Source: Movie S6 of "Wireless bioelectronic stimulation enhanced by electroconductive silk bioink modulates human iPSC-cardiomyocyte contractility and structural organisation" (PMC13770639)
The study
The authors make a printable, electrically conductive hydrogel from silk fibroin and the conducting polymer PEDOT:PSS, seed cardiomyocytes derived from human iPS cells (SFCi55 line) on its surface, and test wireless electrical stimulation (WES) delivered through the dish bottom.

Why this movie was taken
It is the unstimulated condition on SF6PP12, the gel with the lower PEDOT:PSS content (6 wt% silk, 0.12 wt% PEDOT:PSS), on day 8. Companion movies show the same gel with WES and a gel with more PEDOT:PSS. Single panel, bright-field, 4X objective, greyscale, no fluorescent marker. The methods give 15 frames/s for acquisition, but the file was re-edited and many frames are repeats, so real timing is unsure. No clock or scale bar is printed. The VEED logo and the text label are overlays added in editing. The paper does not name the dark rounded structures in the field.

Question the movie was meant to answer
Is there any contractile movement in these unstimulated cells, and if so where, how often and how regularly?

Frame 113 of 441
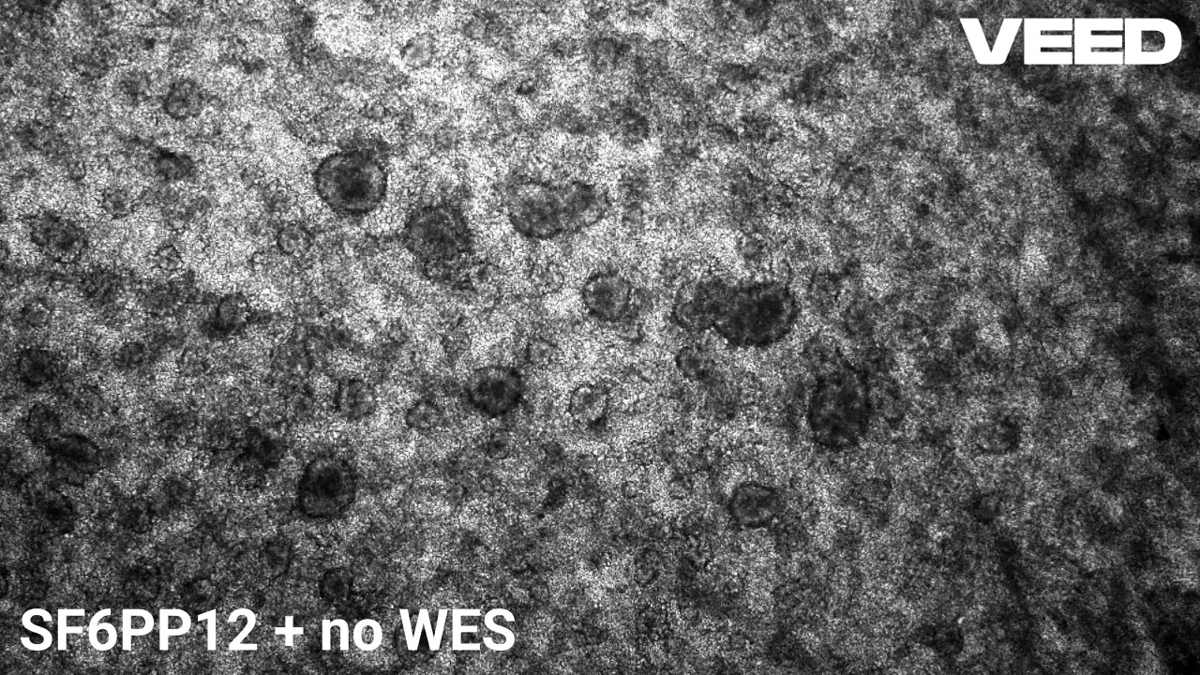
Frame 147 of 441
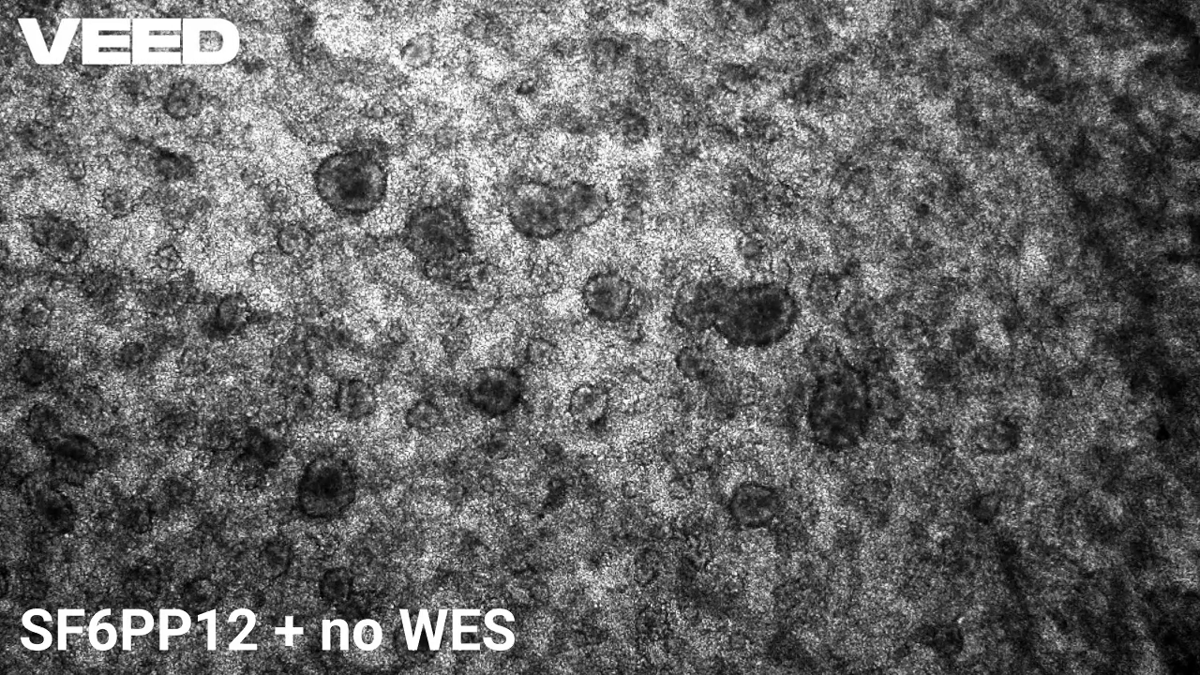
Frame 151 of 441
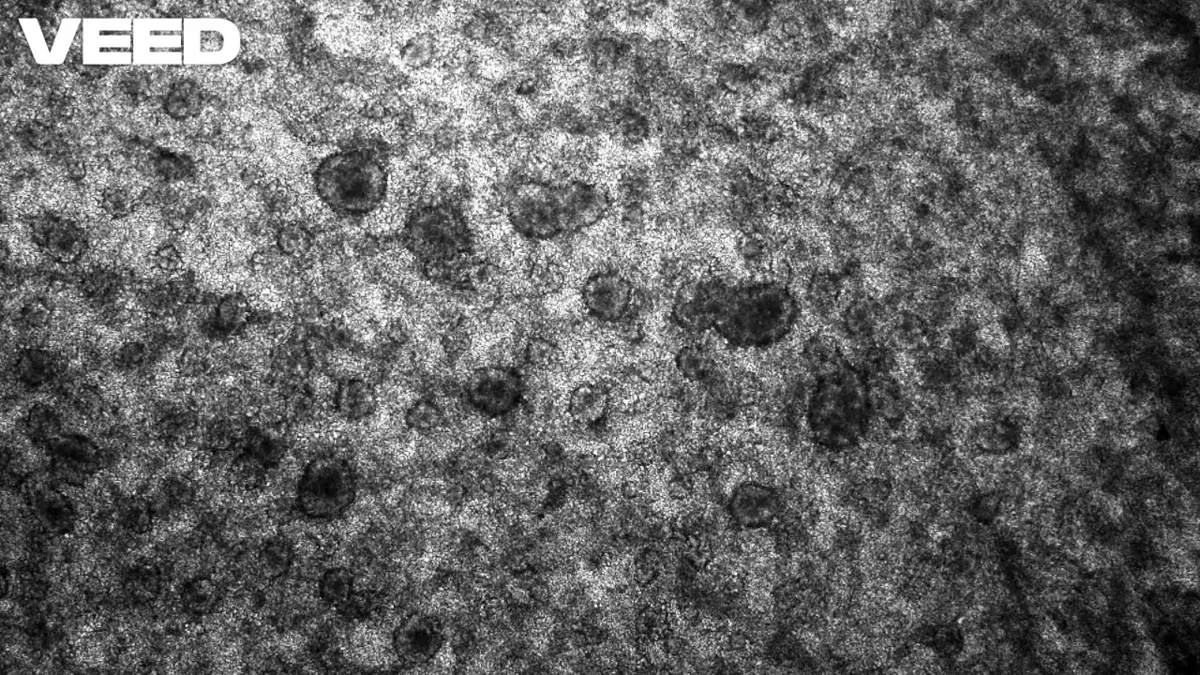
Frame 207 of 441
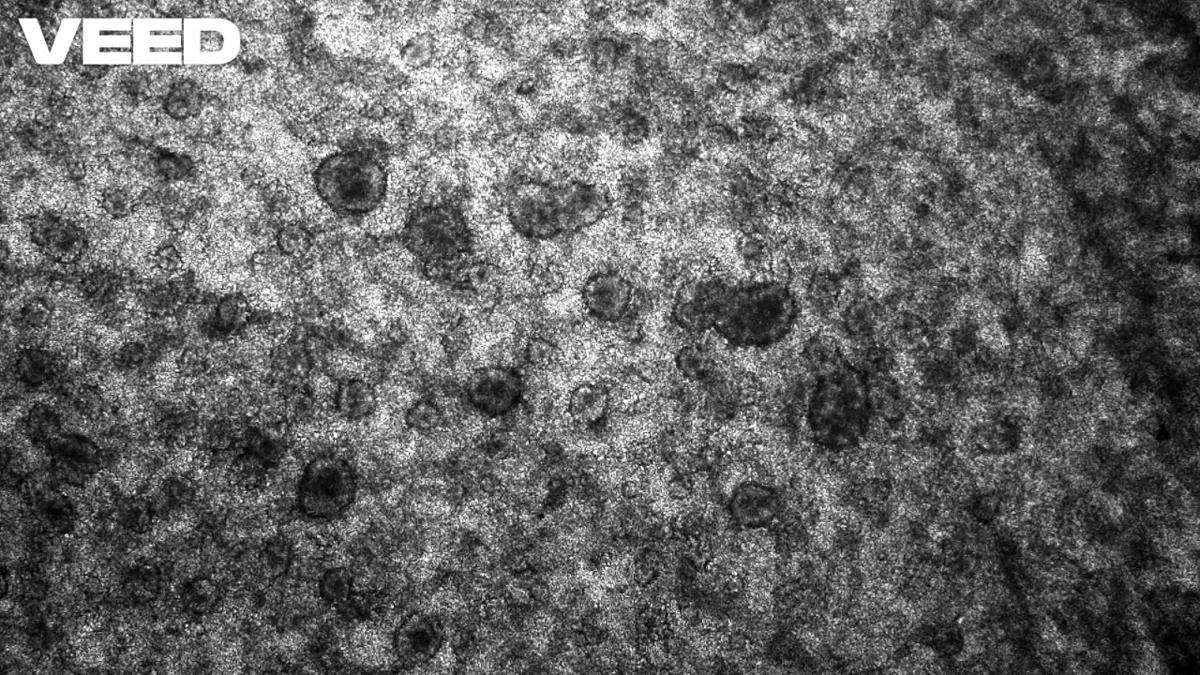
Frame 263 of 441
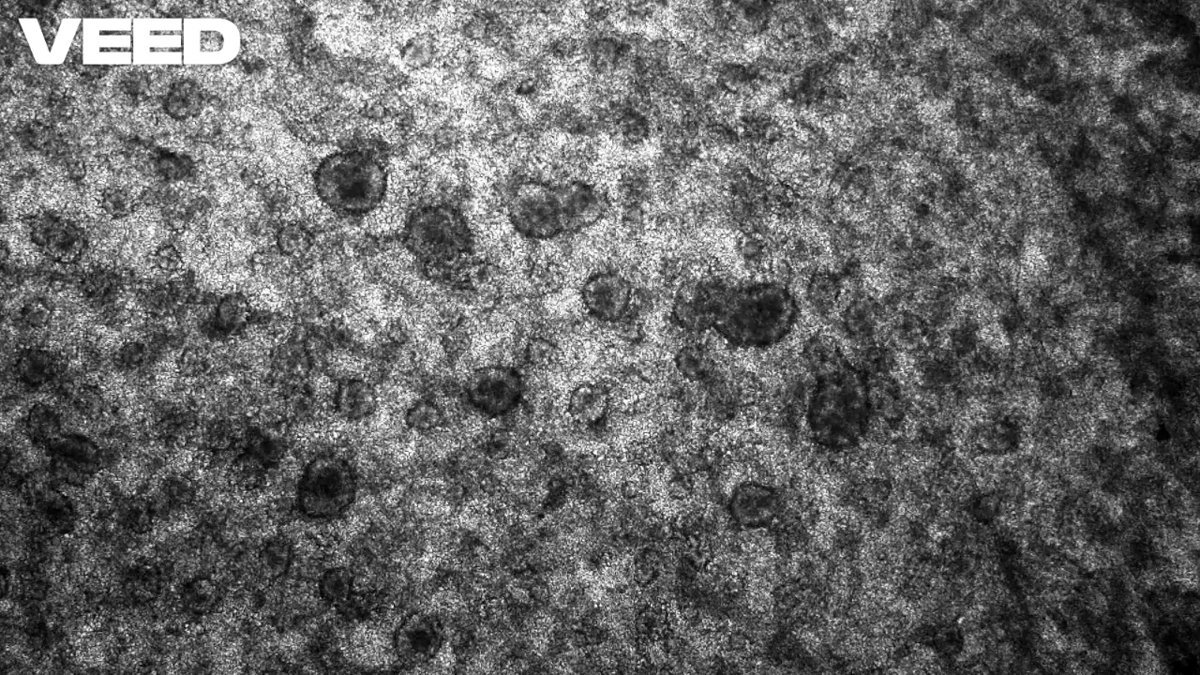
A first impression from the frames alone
The cored cluster follows the distant central group at a nearly fixed delay, so the two may be locked rather than independent. The logged onsets are about 117, 246 and 370 for the centre and 151, 276 and 400 for the cored cluster. The lags are therefore about 34, 30 and 30 frames, constant to about one picture refresh, while the patch next to the cored cluster drifts by more than 40 frames. The summary says that no rhythm is shared between groups, and this pair challenges that. The delay is about 7 new pictures, or roughly 0.5 s at the stated rate. That is long for uninterrupted gap-junction conduction and close to one twitch duration, so the cored cluster starts as the centre lets go. Three explanations fit: slow or tortuous conduction through thin cells, a mechanical trigger from gel recoil, or two independent pacemakers that happen to share a period of about 124 frames. Three paired beats cannot separate them.

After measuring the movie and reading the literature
Constant delay between two beating clumps looks coincidental
Two distant clumps of heart cells beat one after the other at nearly the same delay in three beats, but a fourth beat, seen only as its fading tail at the start of the movie, points to a much longer delay, so two independent clumps with similar tempo is the likelier reading.

Two things are missing. Fig. 7, which shows this experiment, could not be opened, and the cause of any coupling cannot be tested in these movies. The beat that decides the case is inferred from its tail.

The unstimulated field is a mosaic of about 23 timing groups with intervals mostly between 94 and 175 frames. The central sheet is one group; the cored cluster at (325,490) is another. In 3 of 3 fully recorded beats the core follows the centre by 33.0, 32.0 and 29.2 frames. From two other central regions the lag varies by only 2.2-2.4 frames, about as tight as the most variable of ten synchronous spots in the stimulated field (0.3-2.2). The observed delay is therefore real, and these three beats alone cannot reject a lock.

The first reader missed a core beat at frame 24. A centre locked to it would be fully contracted in the first pictures; it is nearly relaxed (0.15 against about 1.0). Fits to the fading tail put the missing centre beat at about -20 to -33 in 4 of 4 central regions, so the lag was about 44-57 frames. Only two of the tails are strong, and the fit implies a centre interval of about 140 frames, longer than the two measured.

Chance can make short matches. Three of 20 groups fit the centre within one picture, more than a rough surrogate expects, so shared timing with the left-edge group stays possible. In the calcium movie of the same gel and condition, 88 of 2211 group pairs match for three beats, against 77 ± 8 for shuffled rhythms, and the next beat keeps the lag in 29 of 150 tests (19%), against 17% for shuffled rhythms. That is another field: it shows how little three beats prove, not what this pair does. The patch next to the core has its own rhythm, and no graded path of delays reaches it.

Timing in seconds is inferred. The paper's beat rates fit 30 frames/s, so the delay is nearer 1 s than 0.5 s. The paper reports a mean 1256 ms calcium delay on this gel, which keeps slow conduction alive as the main rival (13%).

Verdict: independent pacemakers of similar tempo, about 78%. Unattached clusters with their own rhythms are already known (PMC8178324), as is mechanical synchrony of spheroids (PMC8313529). What remains is a caution about reading three-beat delays as coupling.

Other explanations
1. Slow or tortuous conduction, about 13%. For: 3 of 3 seen beats; group 8 also follows at 22, 21, 21 frames; the paper reports a mean 1256 ms calcium delay between regions on this gel without WES, and 31 frames is about 1.0 s if the file plays at 30 frames/s (inferred from rates: 127.7 frames gives 14.1/min against 14.19; S7's 96 gives 18.75 against 19.01). Against: inferred lag of 44-57 on the earlier beat; group 8 fires at about 4 and core at 24, so their order by lag changes (about 20, then 8.8, 6.4, 9.4); patch between is out of step. A changed conduction time on that beat could still rescue it.
2. Weak phase attraction, settling from about 50 to 24-29 frames, about 5%. For: lags fall from centre and paired clusters. Against: from two other central regions they do not fall steadily (31.5, 32.6, 30.2; 26.1, 26.5, 24.3).
3. Gel recoil as trigger, about 3%. For: mechanical synchrony of spheroids exists (PMC8313529). Against: closer patches are not entrained; at frame 24 the centre is almost fully relaxed.
4. Splice at the start, about 1%. Core and left-edge traces run smoothly there.

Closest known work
Nearest opened: PMC8178324 (passages): unattached cardiomyocyte clusters beat at their own intervals, synchronise when attached and part again when separated. Same: separate clusters, own rhythms. Differs: agarose wells, no conductive gel. What is left as new: only that three-beat lag matches among patches on this gel are no commoner than chance in one field, a caution and not a new phenomenon.
PMC8313529 (passages): hiPSC-CM spheroid pairs synchronise through a shared movable surface; near-synchrony under compression, not a fixed long delay.
PMC13770639 (source, passages): calcium delays between regions on the same gel.
Abstract openings only, not opened: PMC517946, PMC3123623, PMC5797104.

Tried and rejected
Withdrawn after the check: the claim that the lag slips more than in coupled regions; two of the central pairings do not. Also withdrawn: that S7 or S10 tests this pair. In a check, 85 pairs and 29 of 145; a check repeats it with another choice of group representative, 88 and 29 of 150. Whole-frame differencing mixes refreshes with the encoder step. Speed-threshold onsets were noisy in weak regions. The lower cored clump at (420,640) is hidden by the label until about frame 150, so (325,490) was used. Difference images of the start were too faint to use alone. S8 gave no usable timing.

